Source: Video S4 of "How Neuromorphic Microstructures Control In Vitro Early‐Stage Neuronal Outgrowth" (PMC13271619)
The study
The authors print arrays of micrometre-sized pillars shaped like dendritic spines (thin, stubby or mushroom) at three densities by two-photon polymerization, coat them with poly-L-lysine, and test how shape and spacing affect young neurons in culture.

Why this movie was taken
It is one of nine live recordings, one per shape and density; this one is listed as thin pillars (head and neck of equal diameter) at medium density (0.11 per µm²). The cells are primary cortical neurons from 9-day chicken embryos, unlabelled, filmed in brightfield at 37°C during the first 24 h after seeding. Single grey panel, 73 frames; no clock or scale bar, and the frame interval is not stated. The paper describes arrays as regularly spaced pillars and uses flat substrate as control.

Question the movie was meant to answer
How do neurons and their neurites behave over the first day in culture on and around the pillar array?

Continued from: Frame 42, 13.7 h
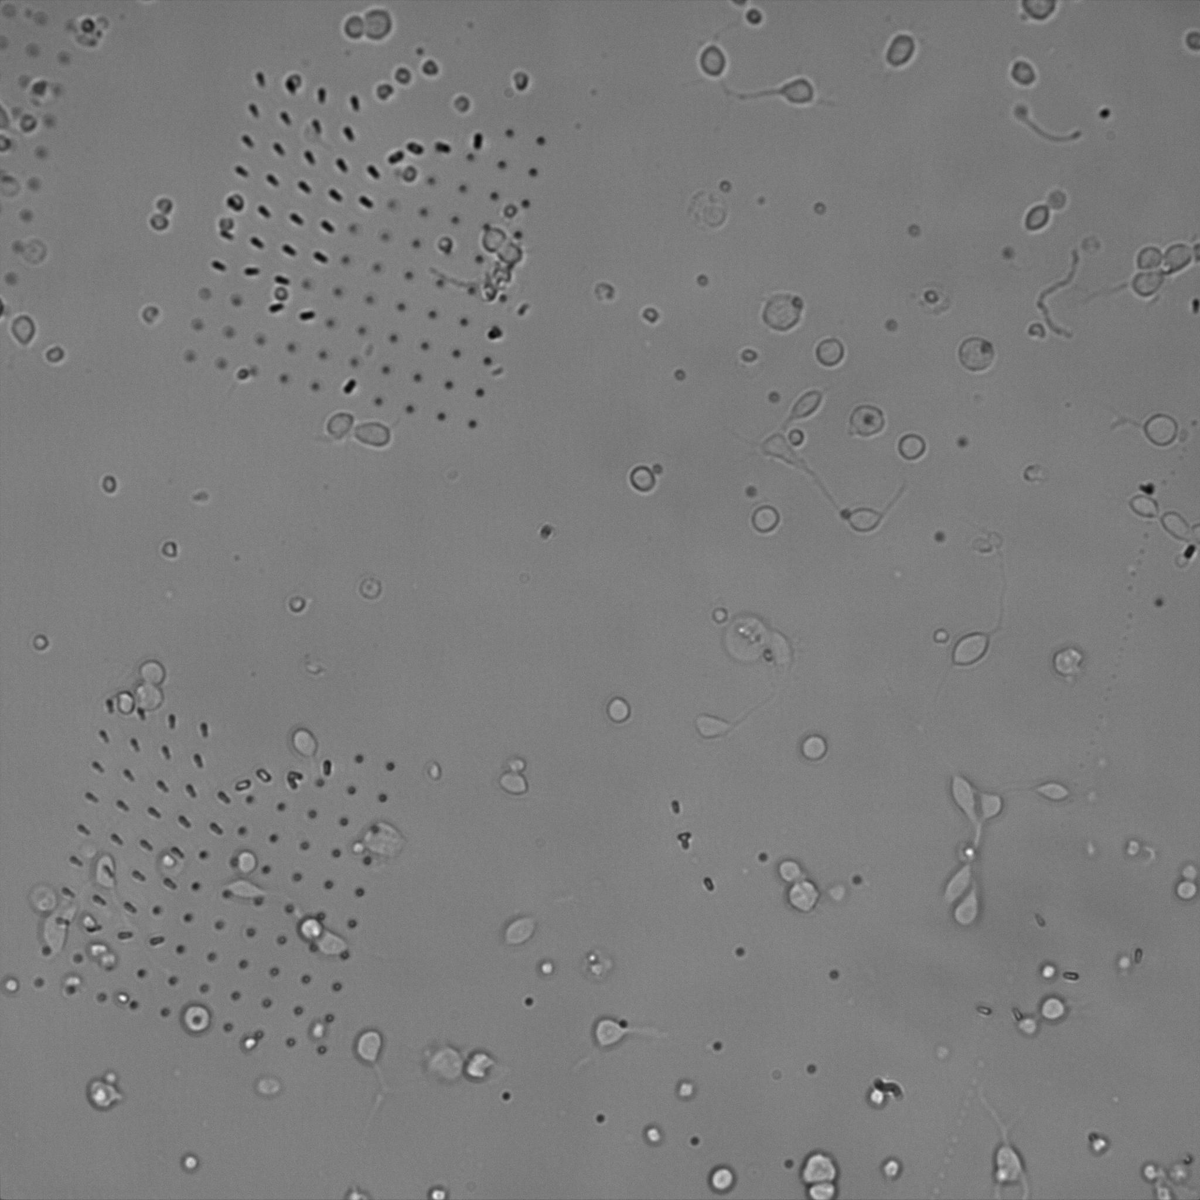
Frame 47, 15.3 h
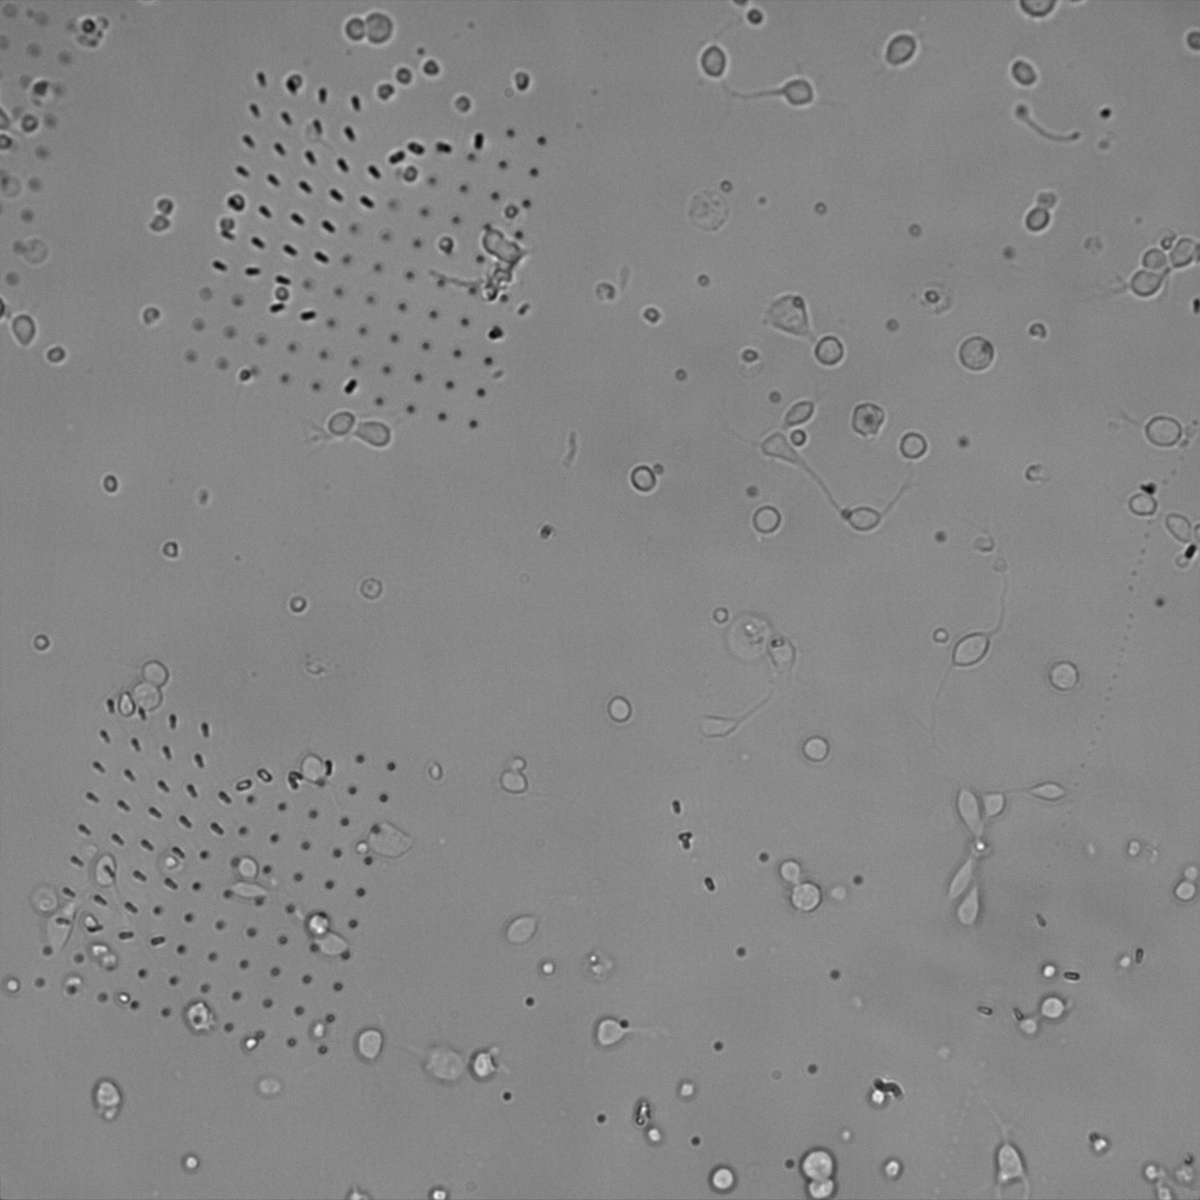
The neurons are converting contacts into soma movement at the pillars too. At the upper edge of the lower patch, a cell reaching toward the pillars stretches by 14.7 h, then jumps more than half a soma diameter between 15.0 and 15.3 h and rounds up among them. That fits tension building on an anchored process before rear adhesion gives way, though pillar or neighbouring material could be the anchor.

On the sparse grid, a large round soma over a pillar polarizes within about 40 minutes, sending a stout process to the round cell beside it by 14.3 h. The process points away from that pillar and persists, so a neighbour probably offers the firmer hold. The earlier translocated soma stays parked.

In the hub, the fourth neuron's thread becomes a clear link to the triangular cell, supporting renewal. Near the granular cell, the pointed neuron's process thickens markedly along the line it has held to its neighbour's tail, probably as microtubules and cytoplasm fill a lasting contact. Conversely, the smooth neuron just below the lower patch loses its long process by 14.0 h, showing that even established-looking neurites remain reversible.

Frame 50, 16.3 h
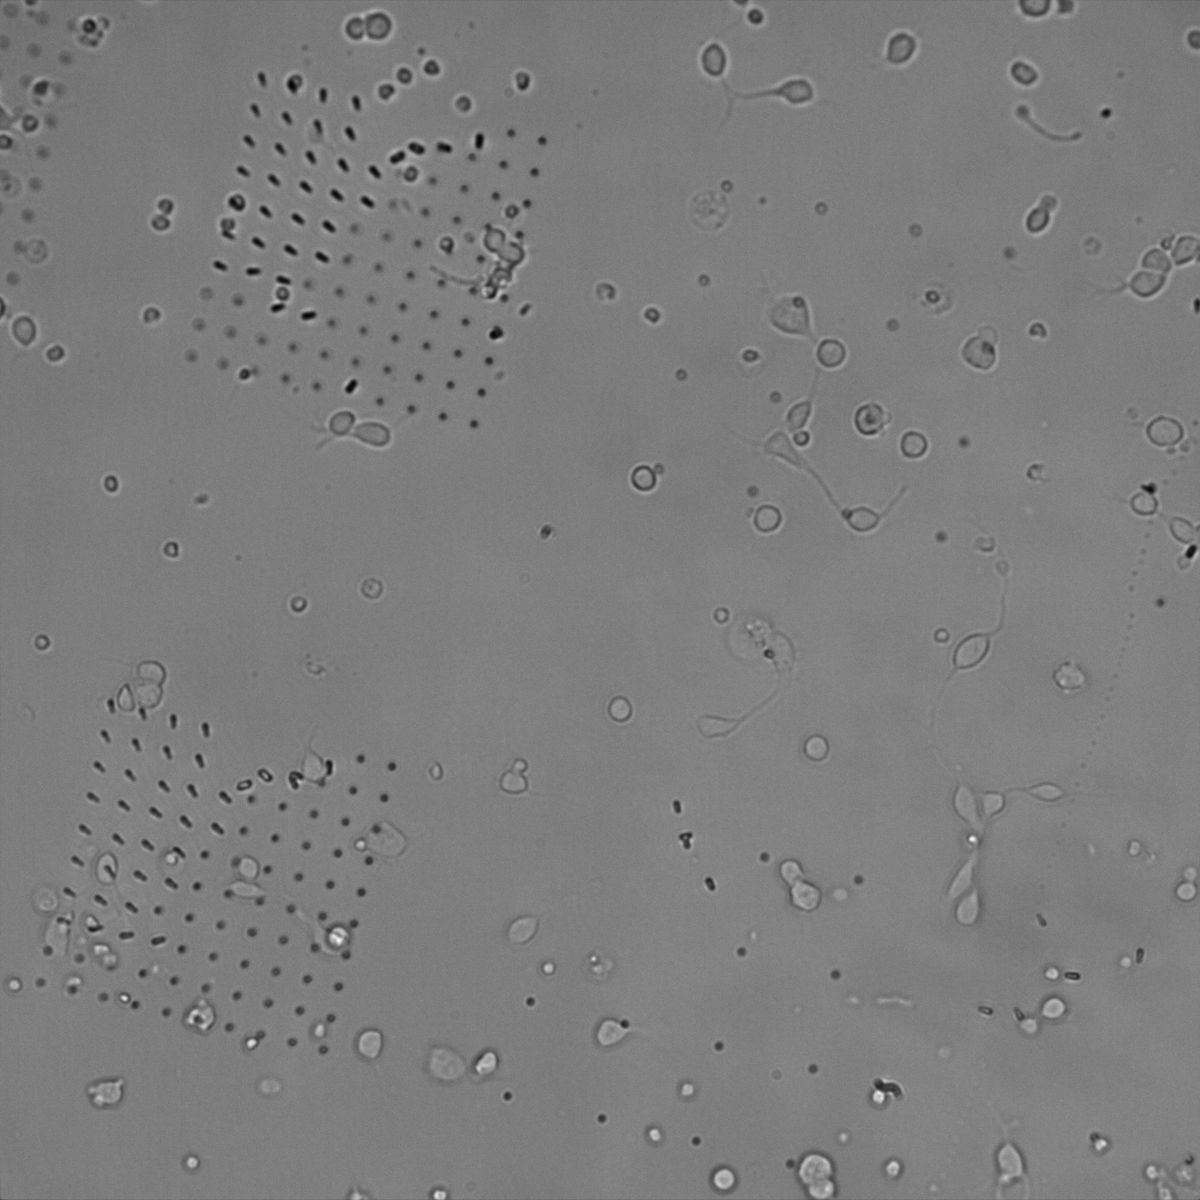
The neurons are reconnecting across gaps, more by extending neurites than by moving somata. Above the open-substrate hub, the oval cell's lower process and a thin process from the hub's upper soma form an almost continuous line, now clearer than before, although membrane attachment can't be resolved.

On the sparse grid, the spindle cell slides down against its triangular neighbour, then by 16.3 h extends its upper process to the round cell above. The same round cell already receives the large soma's stout process, making it a likely shared target. The parked soma keeps its place, and its rear process points toward a different round cell without reaching it. In the lower patch, a rounded cell beside an upper-edge pillar becomes a teardrop by 16.3 h, sending a process out of the patch, so pillar contact does not fix outgrowth direction.

On the upper patch's edge, one elongated mass resolves into two round bodies, more likely overlapping cells separating than a division, since no mitotic figure is visible. Two round cells become irregular and bleb-like, suggesting cortical stress, which has proved reversible before.

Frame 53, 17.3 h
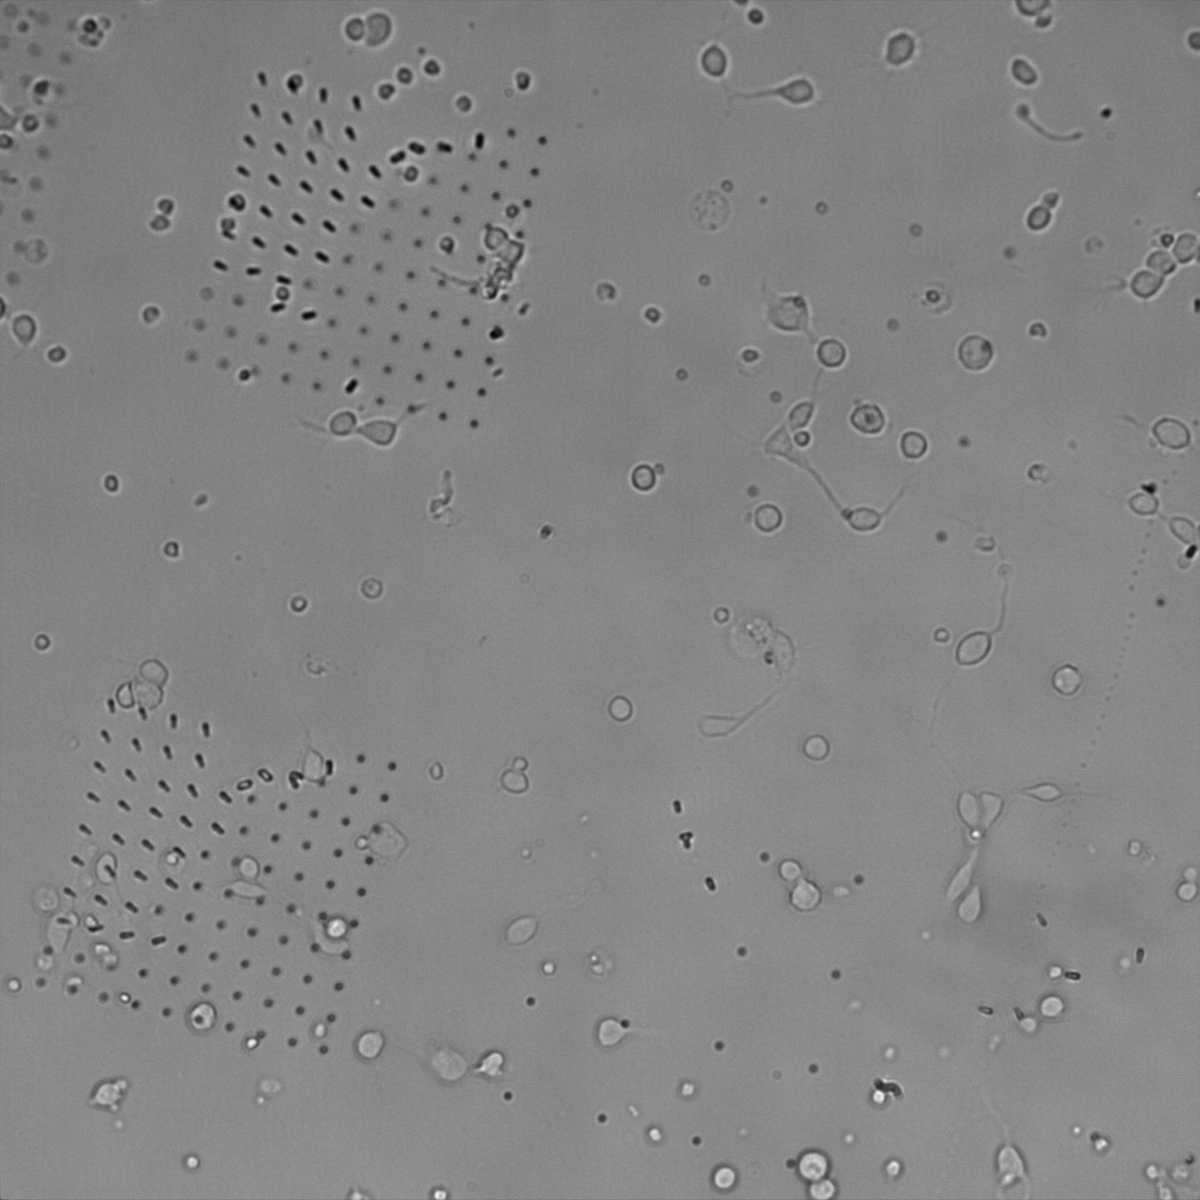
The neurons are reloading tension at existing contacts. Below the upper patch, the paired soma draws into a teardrop that stays tied to its partner, while its process toward the edge pillars thickens. A pillar now looks like a plausible anchor, though the partner contributes hold too.

In the lower patch, a neuron partly hidden under a round cell spreads into a crescent between pillars by 16.7 h and keeps that shape. The concave edge suggests a cortex under tension between adhesions at its ends. On the sparse grid, the parked soma, its triangular neighbour and the spindle cell hold their places, and the spindle's new process to the round cell persists.

In the open-substrate hub, the triangular cell turns against the upper soma. The fourth neuron's link looks thinner after 17.0 h, but its soma remains close and aligned with the triangular cell, so the bond probably holds. The oval cell's line to the hub remains.

Both bleb-like cells are smoother again, arguing against early death. Near the lower edge, a neuron lengthens its upper process, so exploration continues.

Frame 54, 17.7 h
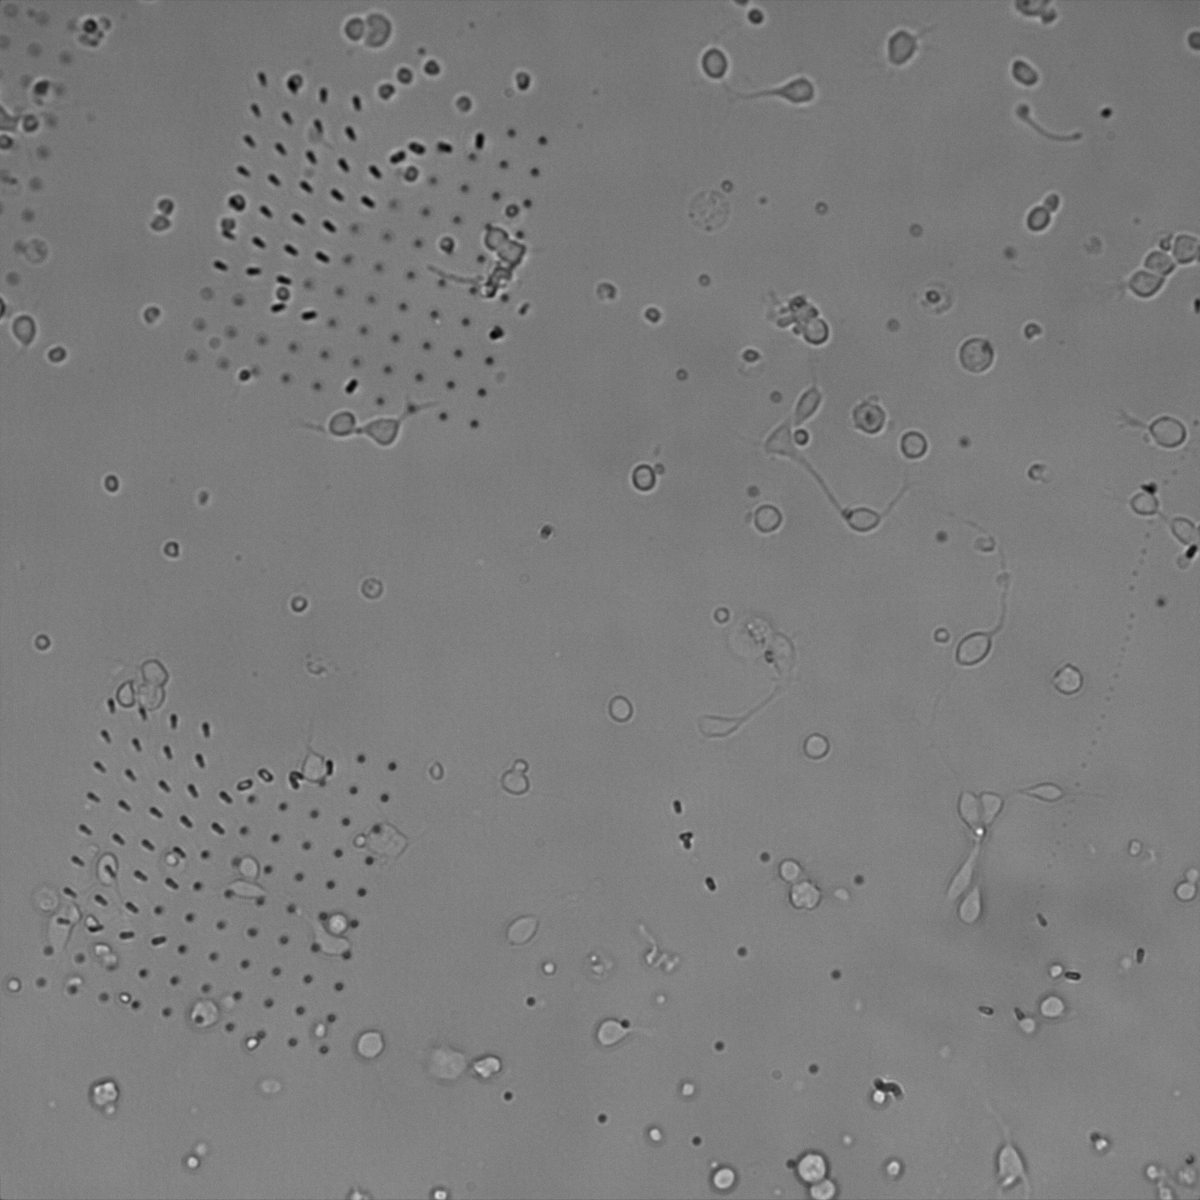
The large soma over a pillar on the sparse grid collapses. Within about 20 minutes it shrinks into a cluster of blebs and loses its stout process to the round cell. Whole-cell fragmentation with loss of processes looks more like apoptosis than the mild blebbing that reversed before, but brightfield can't confirm death. The round cell jumps about one soma diameter toward the remnant, as expected if the contracting process pulled on an attached neighbour; dying neurons are known to contract through actomyosin [PMC5348499].

The pull seems to pass further down the line. The spindle cell tied to the round cell lengthens and shifts about half a soma diameter the same way, off its triangular neighbour, while its thread to the round cell holds. Adhesion between these cells therefore probably bears load. The parked soma stays put.

Below the upper patch, the paired soma's process now splays at its tip among edge pillars, probably a spreading growth cone. Just below the lower patch, the smooth neuron loses its remaining faint process. The oval cell above the open-substrate hub is unaffected and keeps both its neurites.

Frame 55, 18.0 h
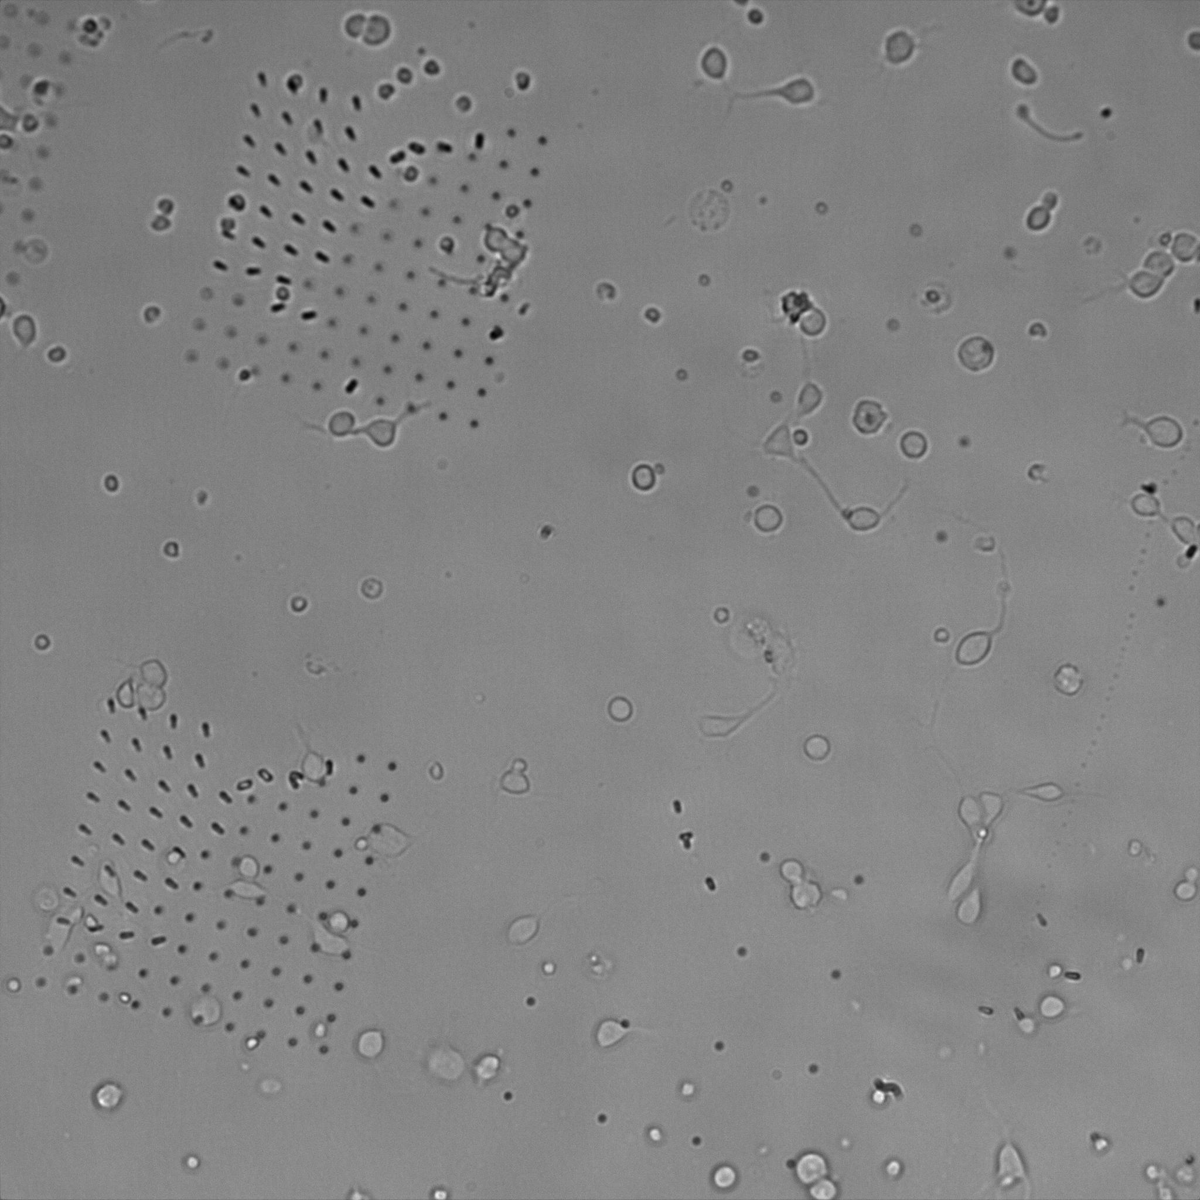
The sparse-grid group is settling after the collapse. The collapsed cell condenses from loose blebs into a small, dark mass, which strengthens the case for apoptosis. The attached round cell stays beside it, displaced by about one soma diameter. The spindle cell shortens into a teardrop, while its process to the round cell becomes clearer. That anchor has therefore survived, with tension probably redistributed along it.

Beside the large granular cell, the crescent-shaped cell loses its smooth outline and turns ragged, yet the thick process between it and the pointed neuron remains. This may be blebbing, renewed filopodial activity or early death. By contrast, lobed cells near the lower edge become smoother, so mild blebbing again looks reversible.

Outgrowth continues. The oval cell's winding upper neurite sends a faint thread past the small body toward the parked soma. A round cell to the side of the lower patch flattens into a triangle with fine processes on both sides, and an oval neuron below it extends its thread. Within the patch, a rounded cell at a pillar stretches into a spindle, probably from new adhesions among the pillars. The paired soma's process still reaches the upper patch's edge.

